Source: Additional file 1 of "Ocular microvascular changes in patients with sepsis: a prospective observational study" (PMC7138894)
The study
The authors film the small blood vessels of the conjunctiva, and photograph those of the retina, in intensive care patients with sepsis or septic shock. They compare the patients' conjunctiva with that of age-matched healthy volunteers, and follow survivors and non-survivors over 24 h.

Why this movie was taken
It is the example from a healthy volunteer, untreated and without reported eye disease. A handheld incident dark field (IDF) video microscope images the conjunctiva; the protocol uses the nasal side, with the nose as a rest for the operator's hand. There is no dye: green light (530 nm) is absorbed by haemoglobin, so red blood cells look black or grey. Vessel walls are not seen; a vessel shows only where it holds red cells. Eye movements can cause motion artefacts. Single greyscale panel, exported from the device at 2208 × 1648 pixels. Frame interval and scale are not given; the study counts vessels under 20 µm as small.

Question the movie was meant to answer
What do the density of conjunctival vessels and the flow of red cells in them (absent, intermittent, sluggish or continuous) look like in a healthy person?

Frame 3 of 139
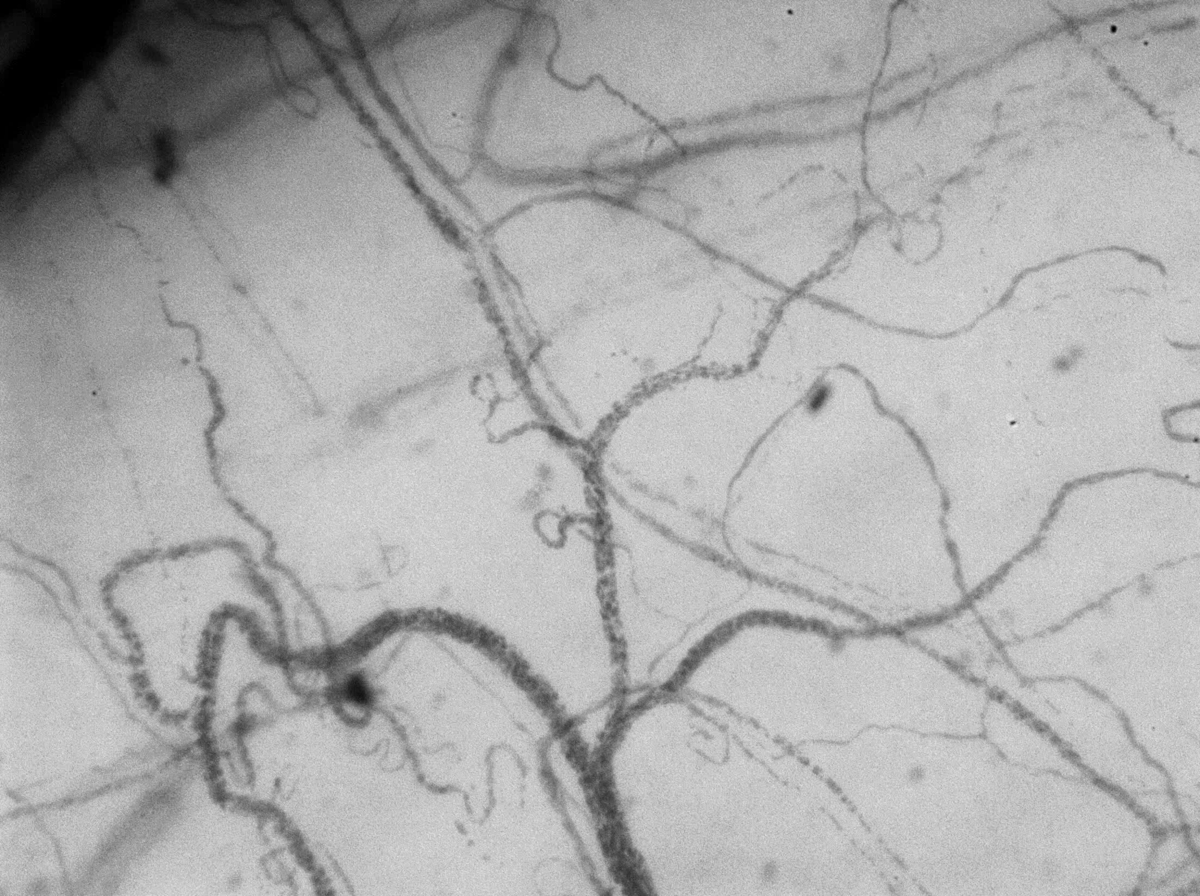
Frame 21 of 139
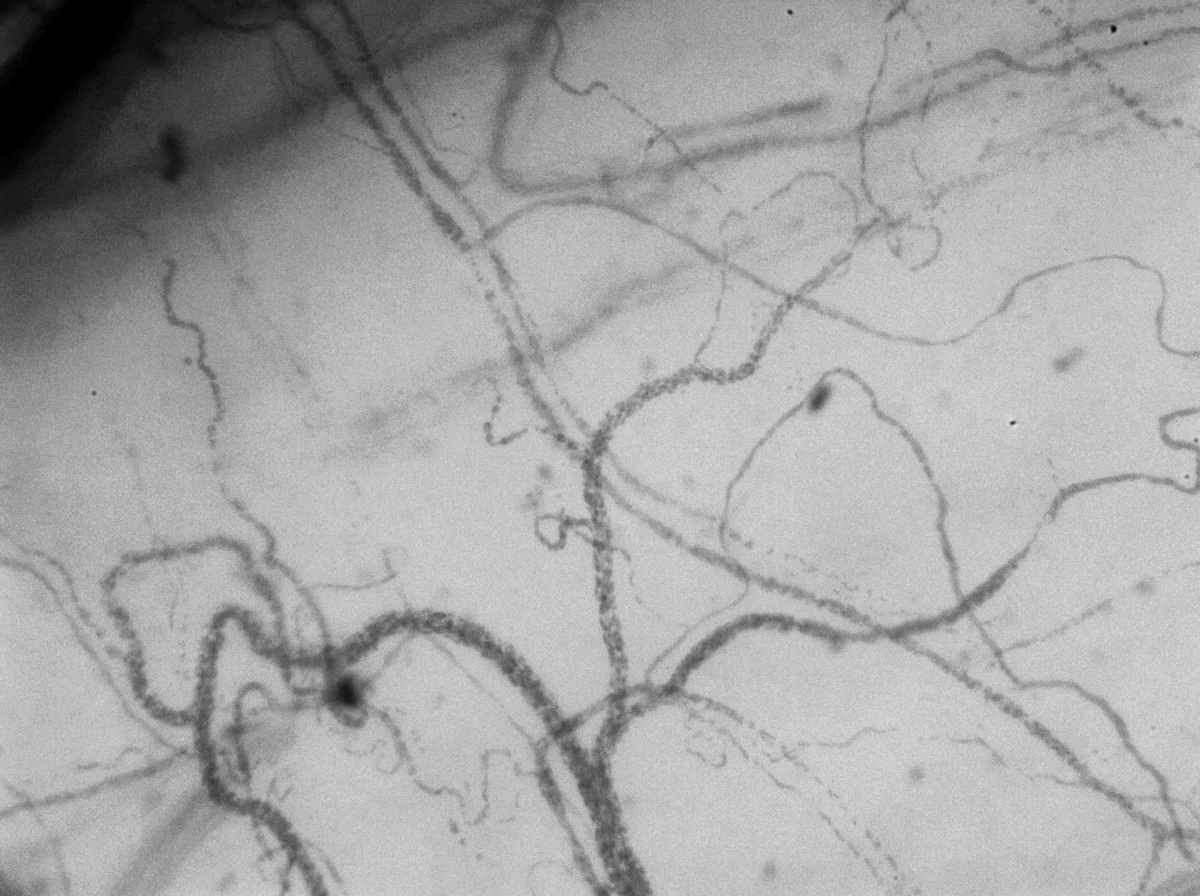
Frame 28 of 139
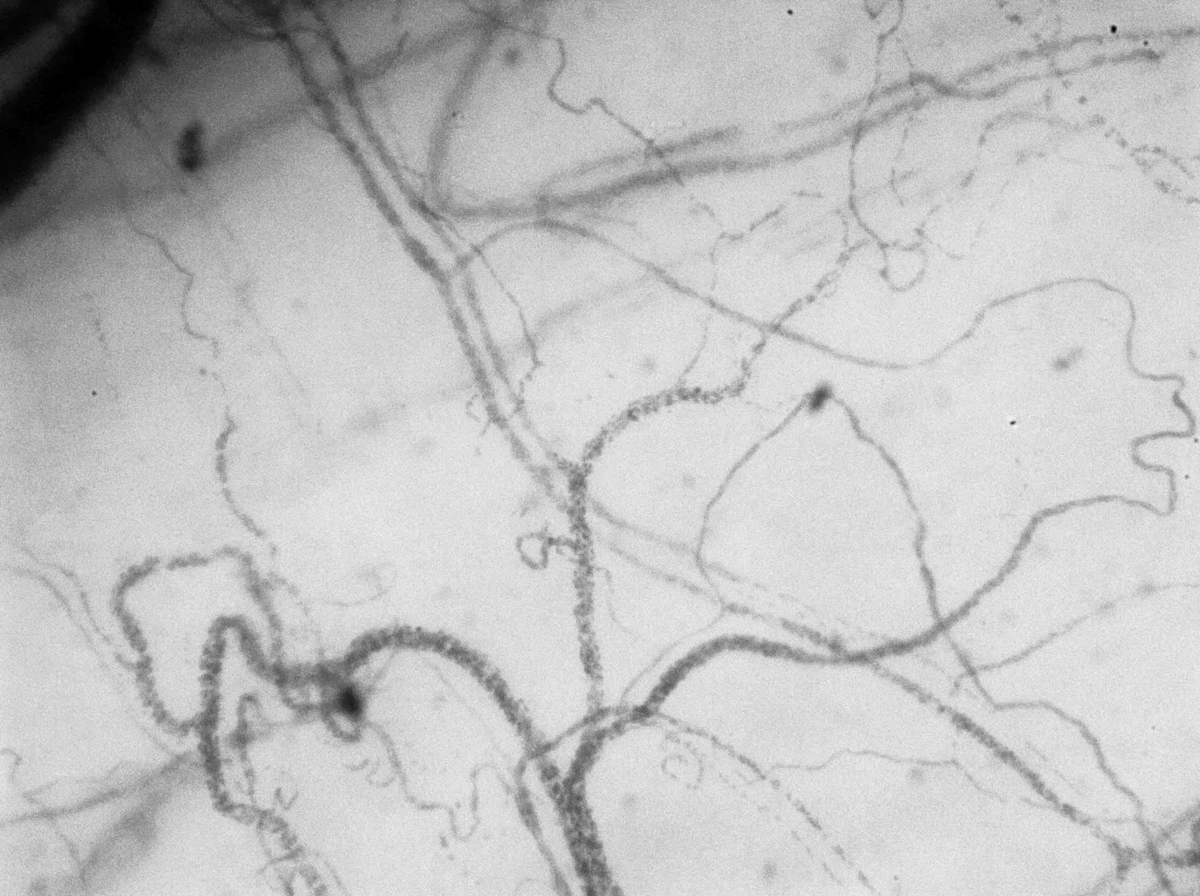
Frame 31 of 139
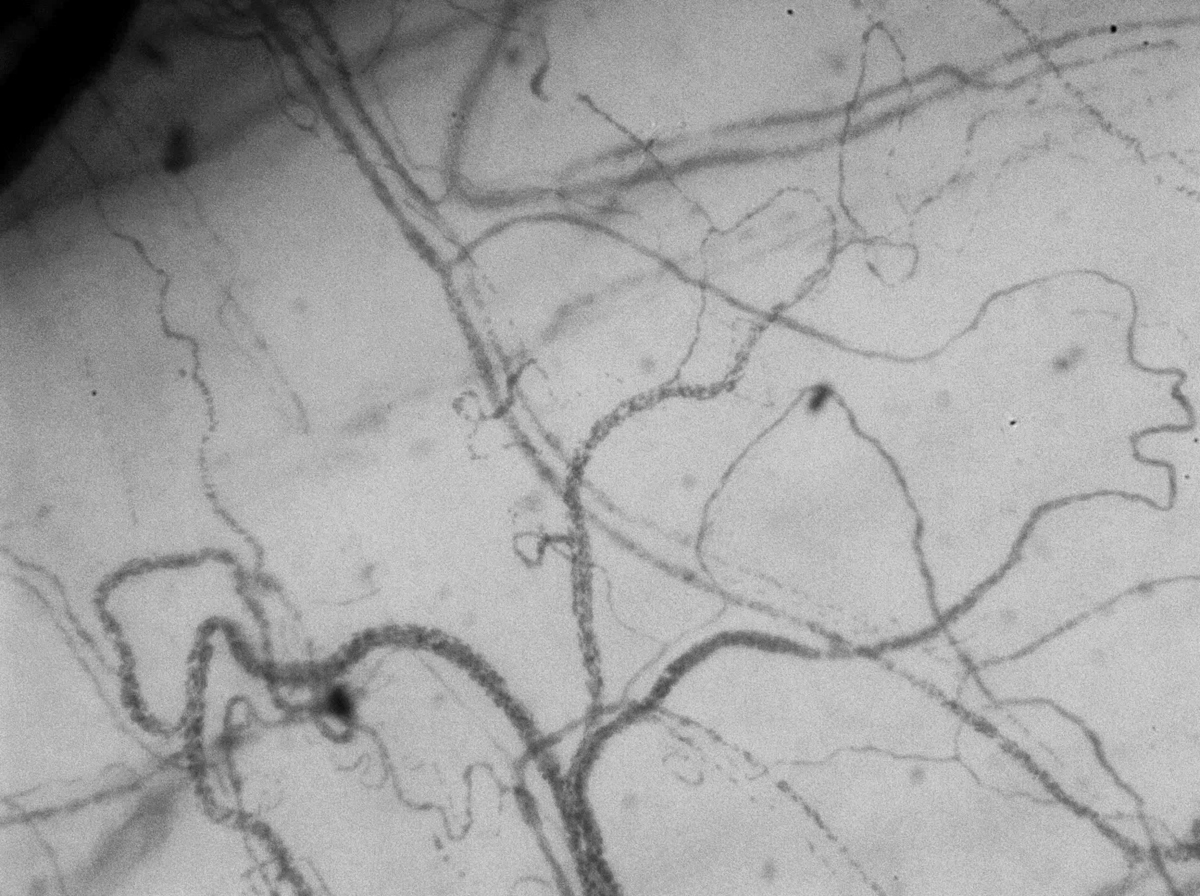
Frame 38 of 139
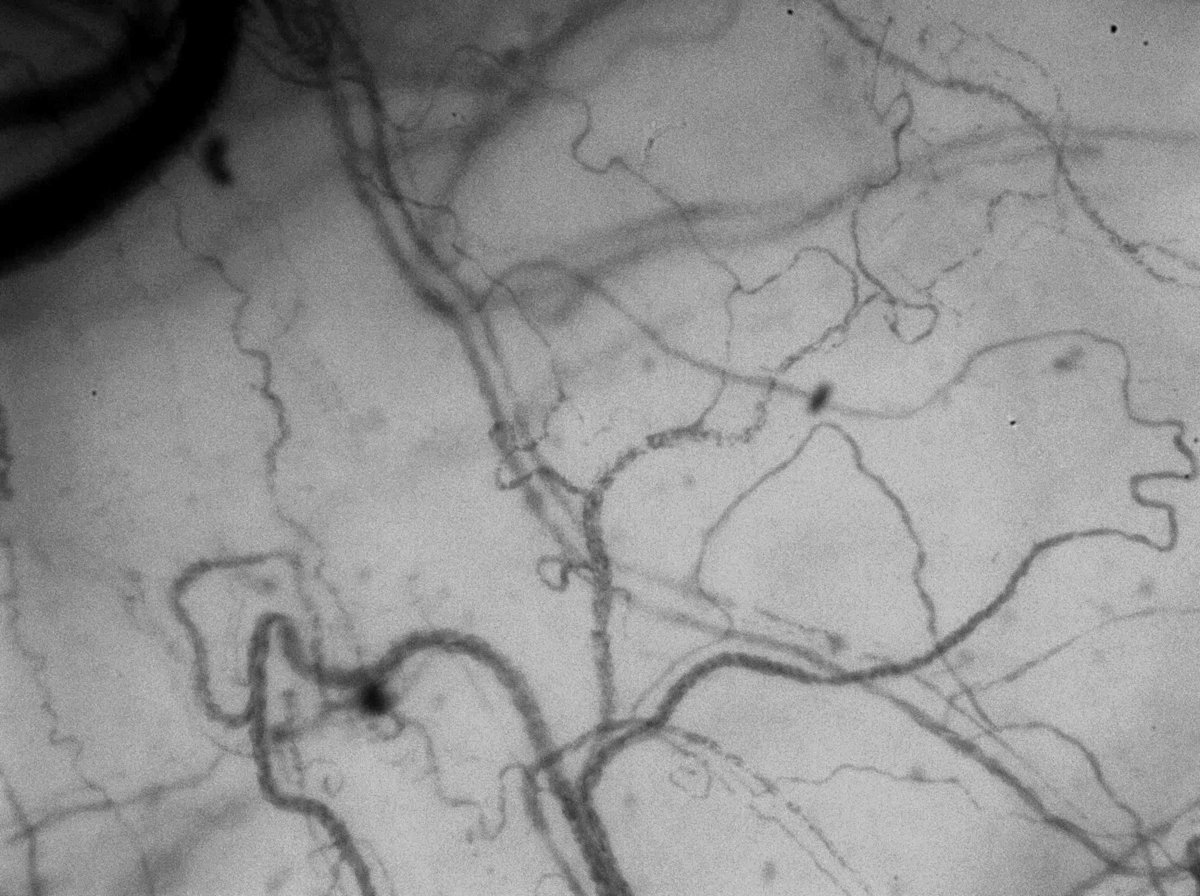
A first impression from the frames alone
A thin loop may act as a fast through-channel from arteriole to venule. Seen: cells enter from a paired vessel, run along a narrow, largely undivided loop and its serpentine bends, and drain toward the trunk. Gaps move several times farther per frame than in the winding vessel, although both are narrow. Established knowledge: preferential channels and arteriovenous shortcuts carry fast flow past slower exchange vessels. Inference: this loop may be such a channel. If so, pooling it with ordinary small vessels would raise apparent perfusion while saying little about exchange.

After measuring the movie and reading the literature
A narrow fast eye-vessel path toward a vein
In one healthy person's eye surface, four gaps between red cells were seen to run one way along a single thin looping vessel into a draining vein, several times faster than cells in one neighbouring vessel of similar width, but its source and any role as a bypass are unproven.

What could not be tested comes first. No oxygen, permeability or vasodilator data exist. Flow in the presumed feeder could not be resolved, and the start of the arch is too often out of focus to follow cells through it. The claim below concerns one loop in one healthy eye.

After registration of frames 21-111, one thin vessel can be traced from a paired vessel, over an arch and round a tightly bent loop, into a widening vessel that joins the trunk. The red-cell column is about 6 px wide at the loop entry, 7-8 px in the bends and over 11 px at the drain.

Four of four gaps that could be followed move one way, toward the drain. Over 16 steps they cover about 159 px per frame in the entry, 95 in the bends and 86 below, with twofold differences between gaps. One winding vessel of similar width moves 10-20 px per frame, a ratio of about 4-16. The reader's "several times farther" holds. Texture correlation did not give independent strong support: weak peaks at 61-71 px in one test, zero shift in another.

Other parts are weaker. The loop has one definite side branch, a sparse capillary leaving its base, so it is not undivided. Speed times width squared agrees between entry and bends but not in the mid-arch or lower loop, so conservation of flow is not shown. The feeder is inferred to be arteriolar, because the arch flows away from it and, in one episode, a cell front in its continuation also moves away. A deeper vessel appears to meet the arch. It shifts against it by up to 30 px vertically and 60 px sideways, while the in-plane junction shifts by about 20 px; a crossing is likelier, but a join is not excluded.

An ordinary short arteriole-capillary-venule path explains what is seen. A true bypass is allowed but untested, and the single slow comparator probably lies on the venous side. Neither other movie shows a comparable fast loop: one septic path has slow gaps, the other movie was seen only as stills.

The source paper pools vessels under 20 um and scores flow 0-3; the passages read, both figures and the supplement do not show this route. The nearest opened paper measured ten conjunctival vessels with a several-fold speed spread, and a review describes many anastomoses. What is left is one traced fast loop: an illustration of known flow heterogeneity, not a new structure.

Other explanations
1. True preferential channel or small arteriovenous shortcut that bypasses exchange, about 15%. For: direct path, high speed, slow continuation of the parent in one episode. Against: 1 side branch, capillary width, a long thin wall that could exchange; nothing measures exchange.
2. The arch is fed partly or wholly by the deeper vessel it meets at (545,235), about 15%. For: median image shows two apparent connectors; arch-start motion not seen. Against: in raw frames the deep vessel shifts relative to the arch by -7 to +23 px vertically and -33 to +27 px sideways, and in frame 60 its hook ends short of the arch. Caveat: the in-plane paired-vessel junction also shifts by about -11 to +9 px vertically and -7 to +13 sideways, so part of the shift is stretching and match error. A crossing is likelier, a join is not excluded.
3. Speed contrast from aliasing, dropped frames or eye motion, about 5%. Against: isolated gaps followed over 2-7 steps after registration. For: the timing of frames is not known.
4. Comparator mismatch (not exclusive): the single slow vessel probably lies on the venous side, so part of the ratio is arteriole/capillary versus venule. Not tested.

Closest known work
Nearest opened: PMC8124391: ten healthy human conjunctival vessels 8-16 um wide, 0.078-0.338 mm/s. Same: several-fold speed spread at similar width; its upper values are close to the slow vessel here. Differs: no vessel traced from feeder to drain, none so fast. Left as new: one traced fast loop only.
PMC9441399 (opened): review; conjunctiva rich in branches and anastomoses, 5-70 um, 0.52-3.26 mm/s. My upper value (about 5 mm/s) exceeds this range but rests on an assumed frame rate.
PMC13601898 (opened): review treating fast non-nutritive microcirculatory flow as functional shunt in sepsis; no conjunctival vessel traced in the passages read.
PMC4512989 (opened): field of view only.
PMC6451216 (abstract only): conjunctival venules 0.49 +/- 0.13 mm/s.
From memory, untested leads: Zweifach's thoroughfare channels; older slit-lamp accounts of conjunctival arteriovenous connections; Koutsiaris 2010 (seen only as a citation).
Searches: checks.

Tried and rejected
Two-dimensional texture correlation gave zero-shift peaks (static residue) in the loop, arch, deep vessels and inner loop, and near-zero or negative shifts (-2 px, registration drift) in the lower venule and pair continuation; it recovered the collecting venule (32 px), while the winding vessel's 10-15 px peak was only slightly above its zero peak.
Parallax test on warped frames was useless because the warp aligned both planes; repeated on raw frames, with the junction control above.
First trace of the arch start followed the deep vessel; redrawn by hand. Arch-start darkness was rejected as a gap signal because it follows focus.
Gap-like signals in badly registered frames (e.g. 67, 68, 86, 87, 97) were excluded. Frames 1-20 and 112-139 were not used.

